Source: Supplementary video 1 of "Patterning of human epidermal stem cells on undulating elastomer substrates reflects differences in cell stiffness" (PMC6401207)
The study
The authors grow primary human epidermal keratinocytes (strain km) on collagen-coated PDMS, a silicone elastomer, moulded with undulations that mimic the junction between epidermis and dermis. They ask how the shape of the surface relates to where stem cells and differentiated cells are found, and to cell mechanics.

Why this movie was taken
It follows live cell behaviour on these substrates. Keratinocytes transduced with lentiviral GFP (green) or mCherry (red) two days before imaging were mixed, and unlabelled cells are also present (grey, in what appears to be a transmitted-light background). The colours only tell cells apart; they do not report stem cell or differentiation state. Yellow is where green and red signals overlap in the image. Cells were seeded 24 h before imaging. No drug treatment is mentioned. Images were taken every 1–2 h on a JuLI Stage recorder; the exact interval, total duration and scale are not given, and no clock or scale bar is visible in the frames supplied. Which part of the undulation is in view is not stated. Single panel.

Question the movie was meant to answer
Do keratinocytes on an undulating substrate move, and if so how do they move relative to their neighbours over time?

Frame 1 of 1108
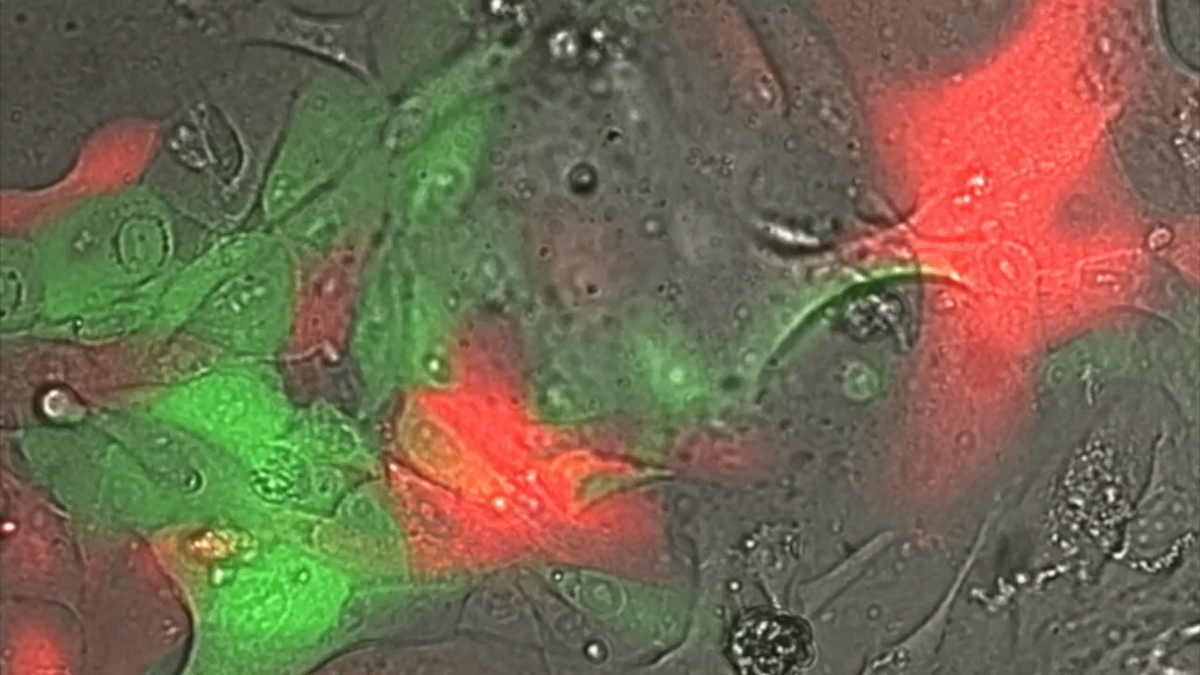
Human epidermal keratinocytes have settled into a largely cohesive sheet 24 h after seeding on collagen-coated, undulating PDMS, with one area still thinly covered. In culture generally, basal keratinocytes grip collagen through integrins, crawl by extending actin-rich lamellae, and hold neighbours through cadherin junctions and desmosomes. Cells that differentiate loosen their matrix attachment and move above the basal layer. The undulations mimic the epidermal-dermal junction, and the experiment asks whether cells on them stay put, travel as a group or slide past one another. GFP, mCherry and unlabelled cells serve as identity tags that make neighbour exchange traceable; they say nothing about stemness.

At this point most cells are flat and spread, with oval nuclei and nucleoli visible in several. GFP cells form a loose cluster with mCherry cells wedged among them, while a large, strongly mCherry-positive area, possibly more than one cell, extends broad arms between its neighbours. A thin GFP-labelled process arcs toward it, its smooth curve suggesting tension. Where the two labels coincide, cells probably overlap in height, through lapping lamellae or early layering, although out-of-focus light could contribute. The blurred central cells, dotted with dark specks, probably lie on one of the rounded relief features that a companion movie of the study shows across the surface. Below the mCherry area the cover is thin, with spindly unlabelled cells beside dark, granular bodies that are probably dying cells or debris. Motion cannot be judged yet.

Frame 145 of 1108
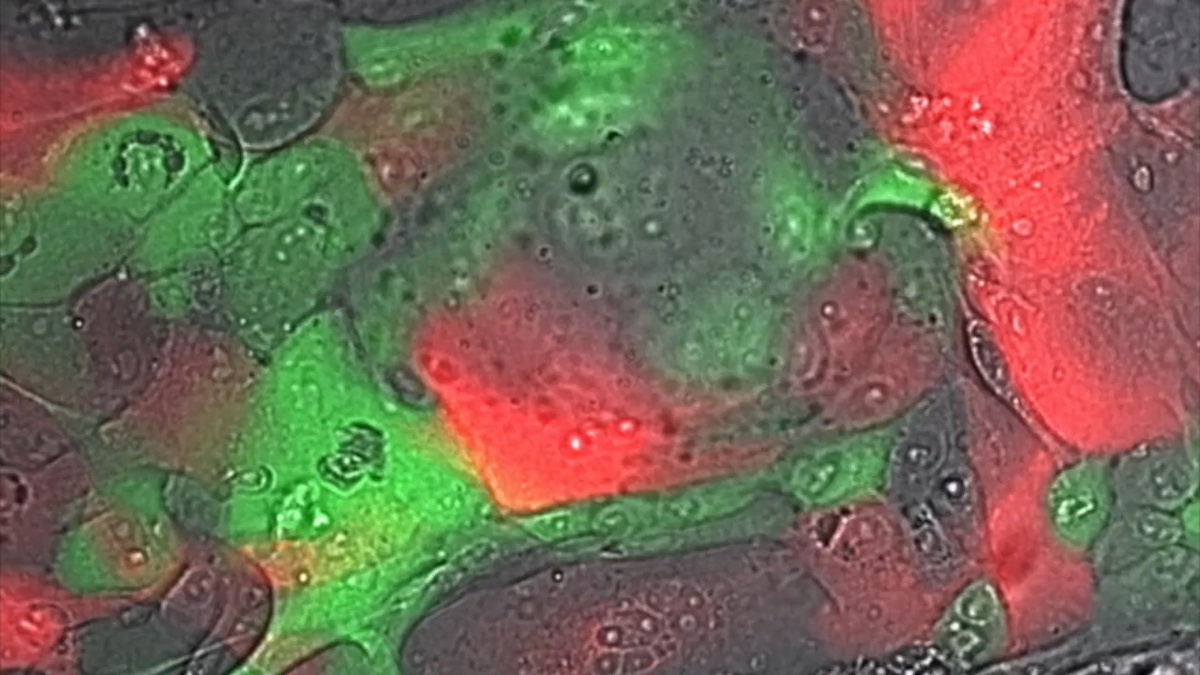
The keratinocytes are moving and rearranging while staying joined, so the sheet behaves more like a slow fluid than a fixed tiling. A dark spot in the central area holds its place as labelled cells shift past it, ruling out stage drift as the main cause.

The large mCherry domain first pushes an arm into the sparsely covered area below it, probably by lamellar crawling, and later draws back behind a straight, taut-looking edge. Smaller GFP, mCherry and unlabelled cells fill in alongside, leaving a separate mCherry cell below. Several nuclei show that the domain was indeed more than one cell. The GFP arc shortens and thickens, consistent with actomyosin contraction or release of its far attachment.

Around the blurred central cells, GFP cells now stretch in a curved band, perhaps guided by the relief or by neighbours' tension. A few GFP cells briefly round up and brighten, which suggests mitosis, although no cleavage is visible here.

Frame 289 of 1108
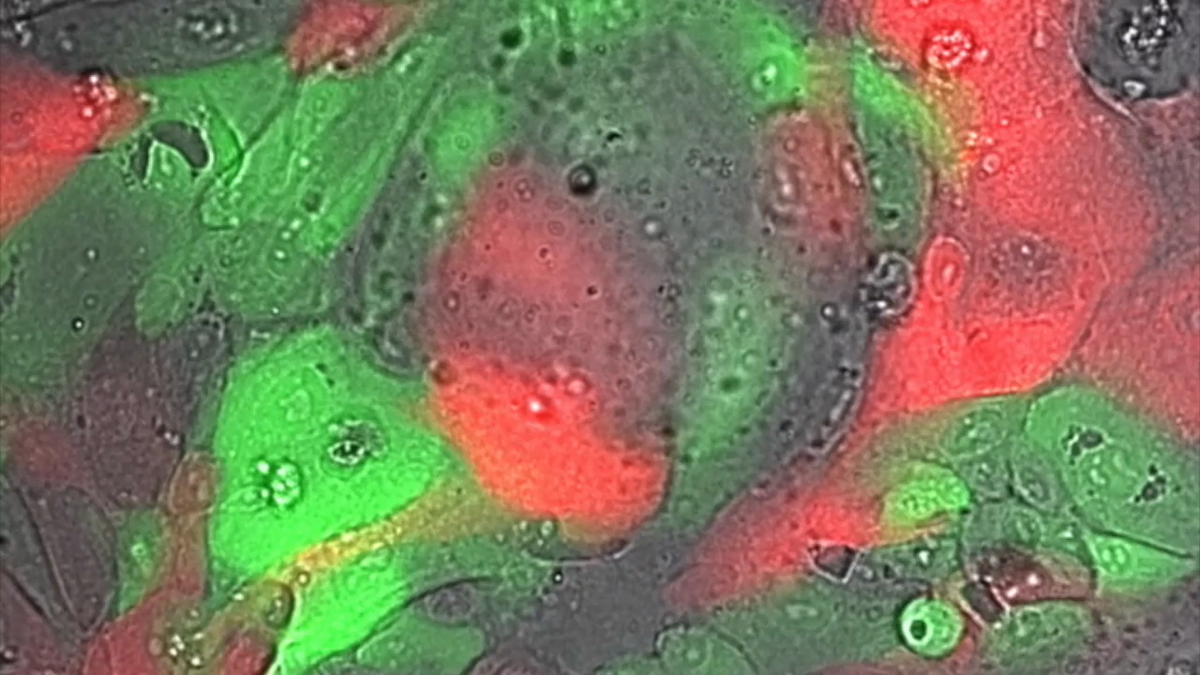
The keratinocytes keep trading neighbours, but not all at the same pace. Compact GFP and unlabelled cells travel together beneath the large mCherry domain and advance into space it gives up. Its lower edge withdraws while one arm is stretched obliquely downward beside them, probably by crawling at the tip and contraction elsewhere. By contrast, the broad, bright GFP cell next to the central region barely shifts, perhaps because it is more firmly attached.

Around the blurred centre, cells now curve into a rounder border. The dim mCherry cells slide up along it and elongate, and unlabelled cells line the flank below them. This fits cells following relief, although the tension of a raised or multilayered cell group could produce the same ring.

Two cells very probably divide in quick succession among the compact cells. A weakly labelled cell rounds into a sphere near frame 209, and one recorded image (1–2 h) later two small cells share a border in its place. In that same image, near frame 221, the GFP cell beside it becomes a bright sphere. By the next image it is two touching GFP bodies, which then move apart and spread, overlapping mCherry. Cleavage itself falls between images, but the sequence of rounding, pair and separation fits mitosis well, so proliferation adds cells while the sheet rearranges.

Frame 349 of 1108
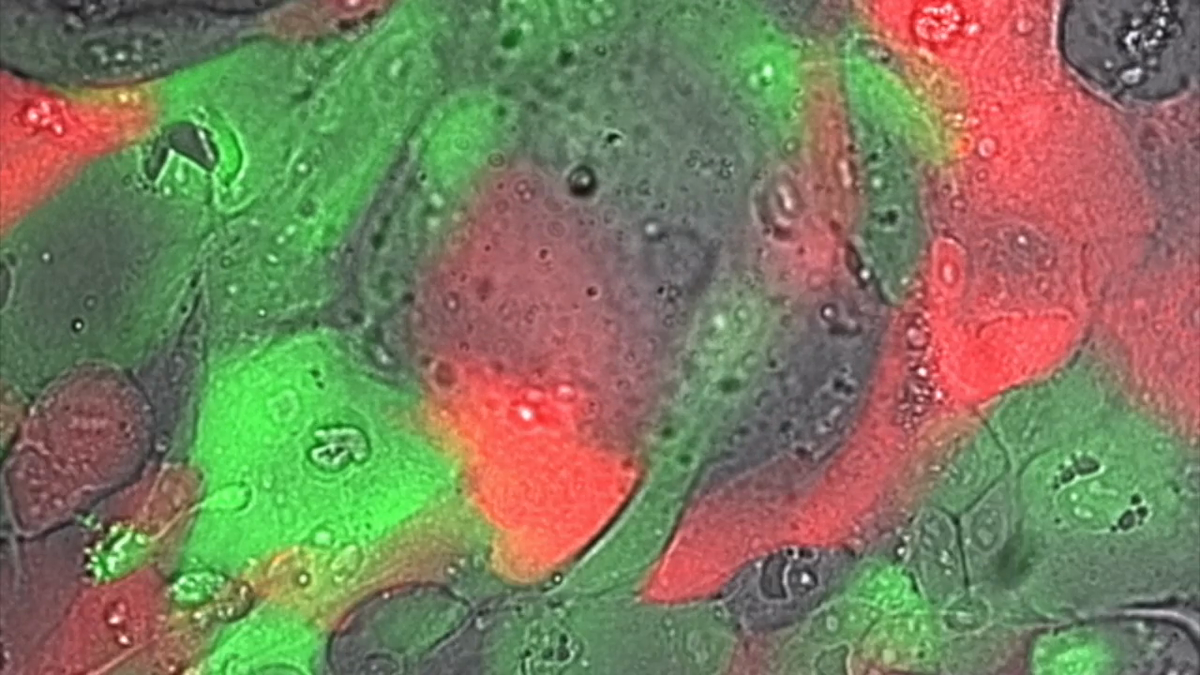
Keratinocytes around the blurred centre now slide past each other in narrow streams. The GFP cell on its flank sends a tongue down between the bright mCherry cell and the mCherry arm, until GFP signal reaches the cells below and its foot widens there. The bright mCherry cell yields its side of this passage and tapers, leaving a straight edge consistent with tension. The likely mechanism is lamellar crawling by one cell while its neighbour contracts and their junctions are remodelled.

The mCherry arm first lengthens and thins along the same path, then its tip draws back and broadens, so protrusion is reversible. A small, bright GFP cell slips out from its overlap with the arm and moves below it, showing that such overlaps can be temporary. The broad GFP cell still holds its position.

On that cell's far side, two abrupt changes appear in the last image. A small oval GFP cell, whole until then, shrivels into a bright, blebbing body, which is the look of apoptosis, though no death marker is present. The dim mCherry cell next to it draws up into a rounded outline with a short bar across its middle, probably a metaphase plate. The rounded granular body beside the arm also breaks up, and granules appear along the arm, consistent with a dying cell fragmenting or loose debris dispersing.

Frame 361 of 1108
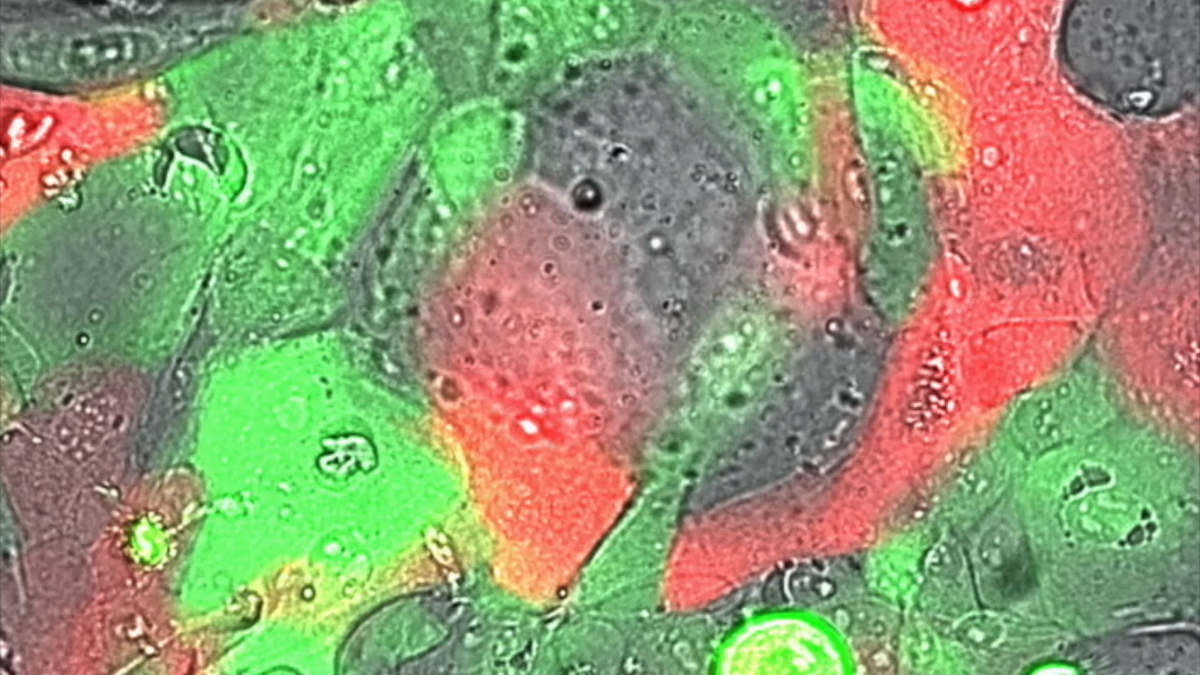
The keratinocytes have changed little in shape in the single step to the next recorded image. The whole field shifts, refocuses and brightens at this point, so the recording was probably interrupted, and only changes of outline can be read as biology. Central cells now show clear mutual borders because the focus has changed, so part of their earlier blur was optical rather than layering.

The GFP tongue keeps its pinched waist and its foot, fanned out between the bright mCherry cell and the mCherry arm, whose tip is a little blunter. The unlabelled cell alongside points toward the waist. This fits a spreading lamella gripping below while actomyosin tension and crowding pinch the middle.

On the far side of the broad GFP cell, the shrivelled GFP cell is now a compact, very bright body with fine blebs and thin fibres to its neighbours, as expected of a dying cell condensing and pulling away from its attachments. The rounded dim mCherry cell beside it has flattened again, with a cluster of vesicles where the bar had been. If it was in mitosis, no second daughter is evident.

Below the arm, a large GFP sphere has appeared with a sharp rim, and another lies partly in view nearby. Detached cells settling there, or cells brought into view by the new focus, are both possible. The broad GFP cell holds its position.

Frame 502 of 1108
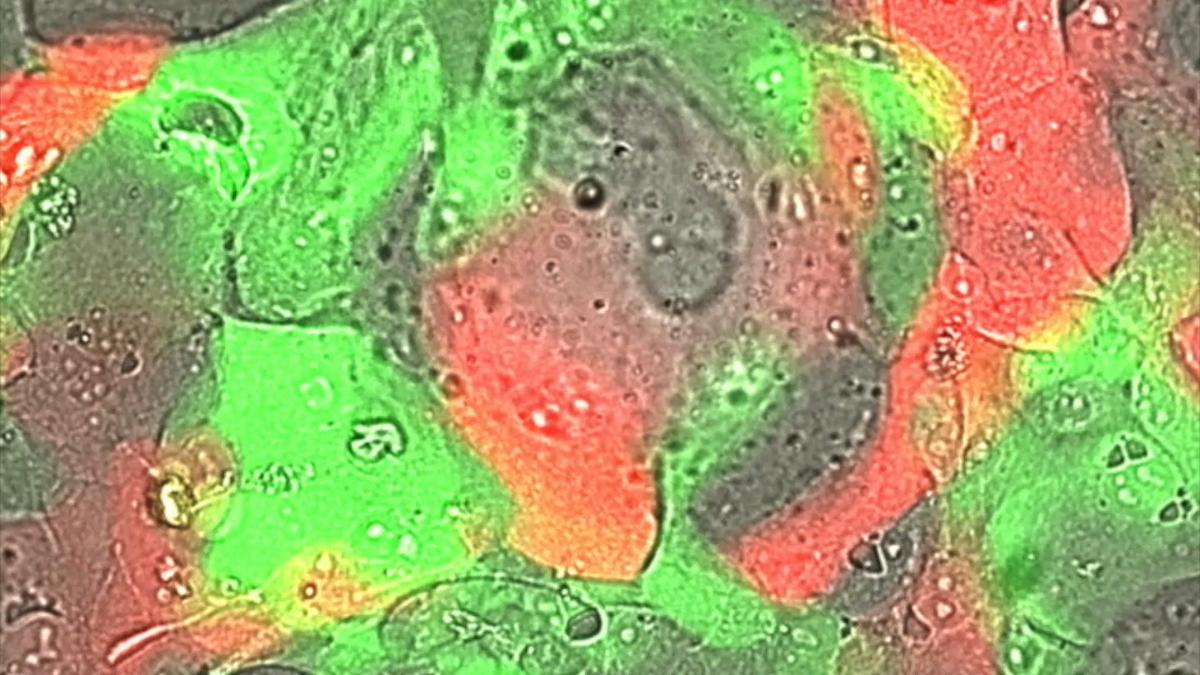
Small keratinocytes are now passing across a larger neighbour rather than only around it. A compact, bright GFP cell beside the mCherry arm overlaps it, draws back, then overlaps more broadly with fine radiating lines, and GFP signal finally collects farther up the arm's margin, apparently as the cell moves on. The arm's granules barely move, so one cell probably crawls over or under the other with little grip between them. Compact, weakly labelled cells later occupy the same margin.

The arm's tip keeps shortening, and the unlabelled cell inside it becomes a smooth oval. The bright mCherry cell pushes across the passage, squeezing the GFP waist while its foot spreads below, consistent with crawling plus contraction. Within the central group, dim mCherry cells meet beneath the unlabelled cell, which narrows to a rounded lobe. Fixed specks there probably mark the substrate.

The condensed GFP cell on the far side of the broad GFP cell is breaking down: it buds off a rounded GFP body, then its core loses GFP and leaves a granular remnant. This supports death rather than mitosis, and its neighbours stay joined around it.

The GFP sphere stays round through about nine images, then leaves view without visible daughters, making mitosis less likely than loose attachment.

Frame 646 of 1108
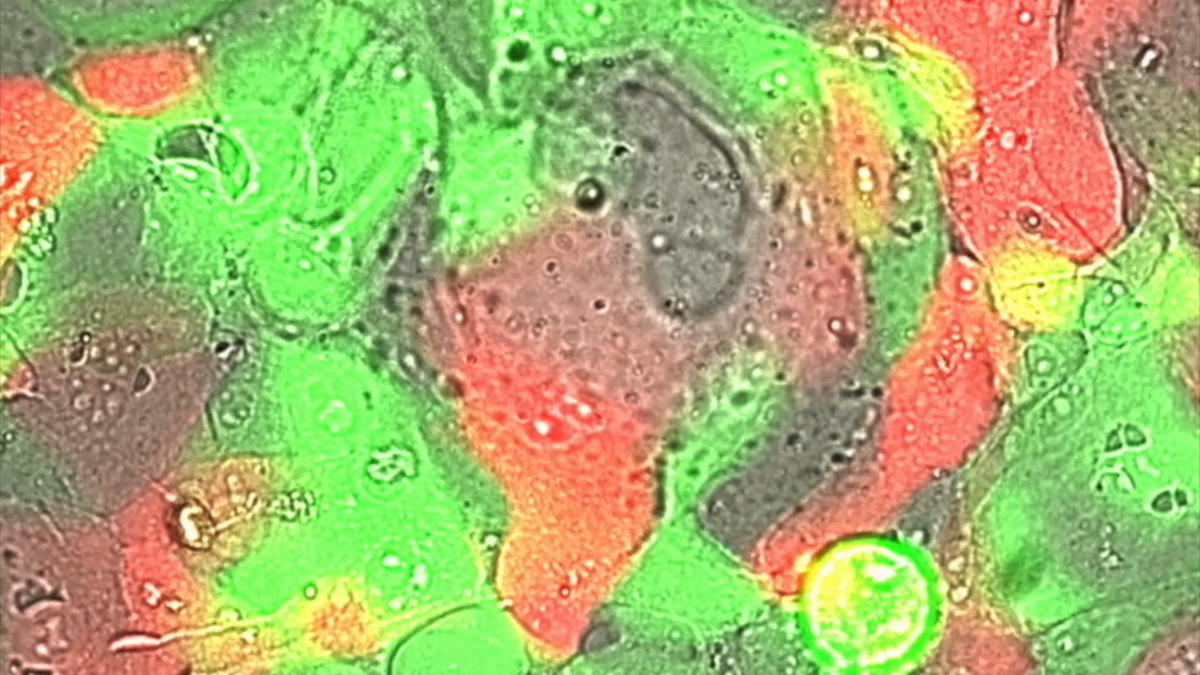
The rearrangement is now concentrated around the central group, whose interior stays largely in place. The bright mCherry cell, blunt-ended before, gradually narrows and drives a tapered tongue down between the broad GFP cell and the GFP foot, probably by crawling at its tip while its sides contract. The broad GFP cell, stationary until now, gives up ground: its upper border loses its straight edge as the GFP neighbour above bulges into it, and its sides draw in.

The mCherry arm shortens into a thicker body with a thin tail. GFP overlap on its flank comes and goes, then a compact cell carrying both signals settles between the arm and the mCherry domain, whose contact narrows. Stacked cells probably explain this dual signal.

A sharp-rimmed GFP sphere drifts in and reaches the arm's tail without flattening or dividing. It probably rests loosely on the sheet, though whether it is the earlier sphere is uncertain.

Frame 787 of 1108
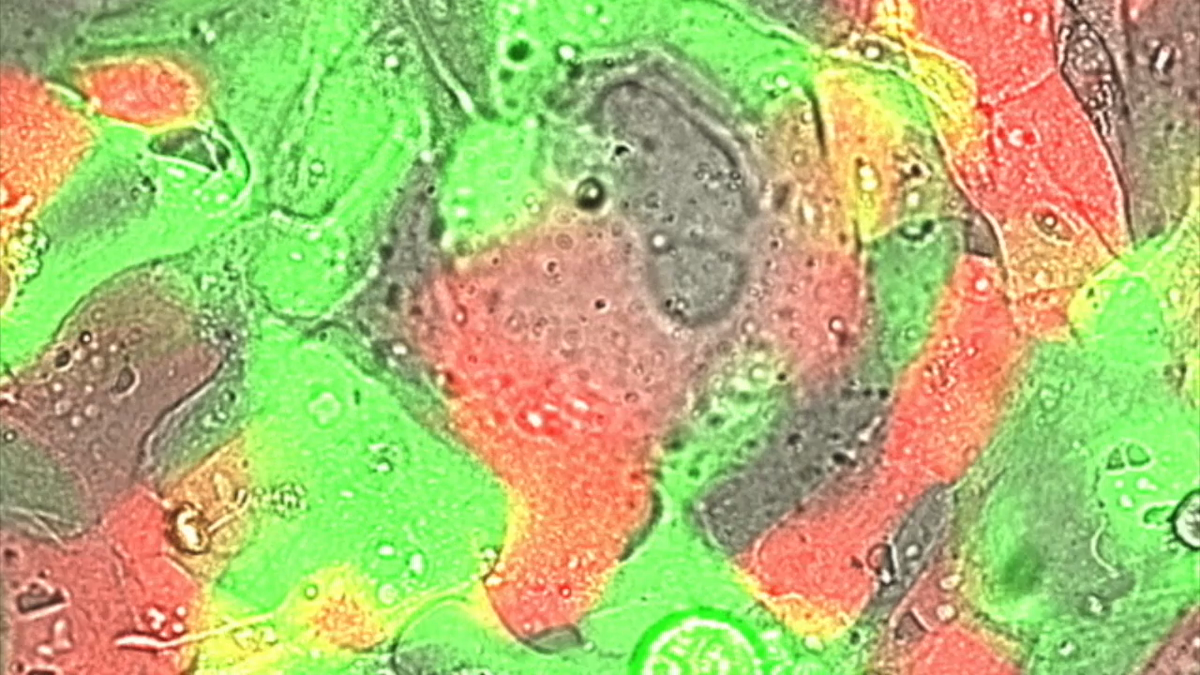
The dual-labelled cell between the mCherry arm and mCherry domain now separates into two layers. GFP signal slides off sideways, leaving a dim mCherry flap against the arm, then returns partway over it. A GFP cell is probably crawling over or under a thin mCherry lamella, which supports the stacking proposed earlier.

The GFP sphere loses its mCherry component once it moves off the arm and over GFP cells. That signal therefore came largely from the arm beneath it, so the sphere is probably loosely held on top. Its departure uncovers a broad foot on the arm, so the tail probably spread again, though the sphere hid when.

Later, the broad GFP cell pushes its flank into the mCherry tongue, overlapping it, while the tongue's tip blunts and draws back slightly; the earlier yielding was reversible. On its far side, GFP cells extend a band above the dim mCherry cell. The central group barely moves, as if more firmly anchored or hemmed in.

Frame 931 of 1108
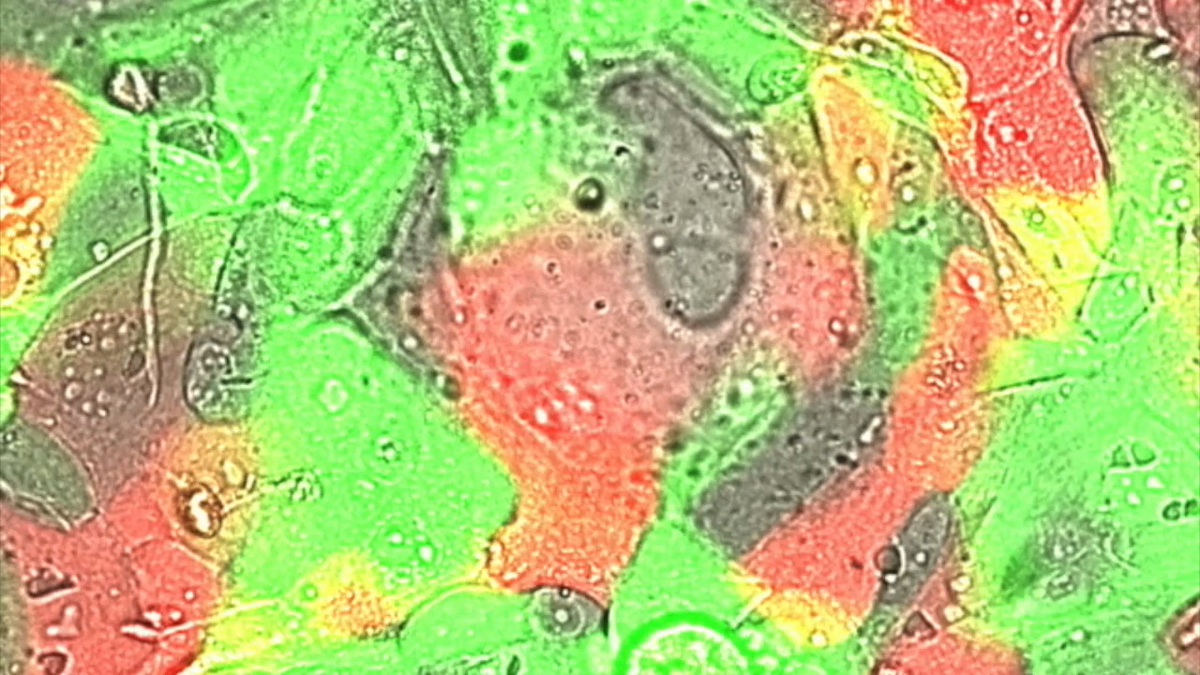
A labelled keratinocyte is lost from the sheet without disrupting its neighbours. The flat mCherry cell above the dim mCherry cell rounds by frame 803 into two bright bodies plus fragments. One body has lost its mCherry signal by 827 and the other by 839, leaving an immobile refractile remnant and a grey disc. Death with membrane rupture, releasing the soluble reporter, explains this better than division.

Close by, the GFP band collapses into a thin, straight strand, probably by contraction or retraction under tension. A second strand, which appears abruptly and crosses several cells, could be a retraction fibre, a fold or debris. The unlabelled cell beside the broad GFP cell spreads toward the dim mCherry cell, then recoils and rounds near frame 899. One image later it holds two nucleus-like bodies, each with small dense spots, separated by a cleft. That suggests division, although the halves stay together and vacuoles cannot be excluded.

Across the sheet, GFP cells advance along the mCherry domain as unlabelled cells give way, and GFP overlap with its lower end comes and goes. The mCherry tongue retracts until about frame 851, exposing an unlabelled cell at its tip, then holds that line, while the central group stays put.

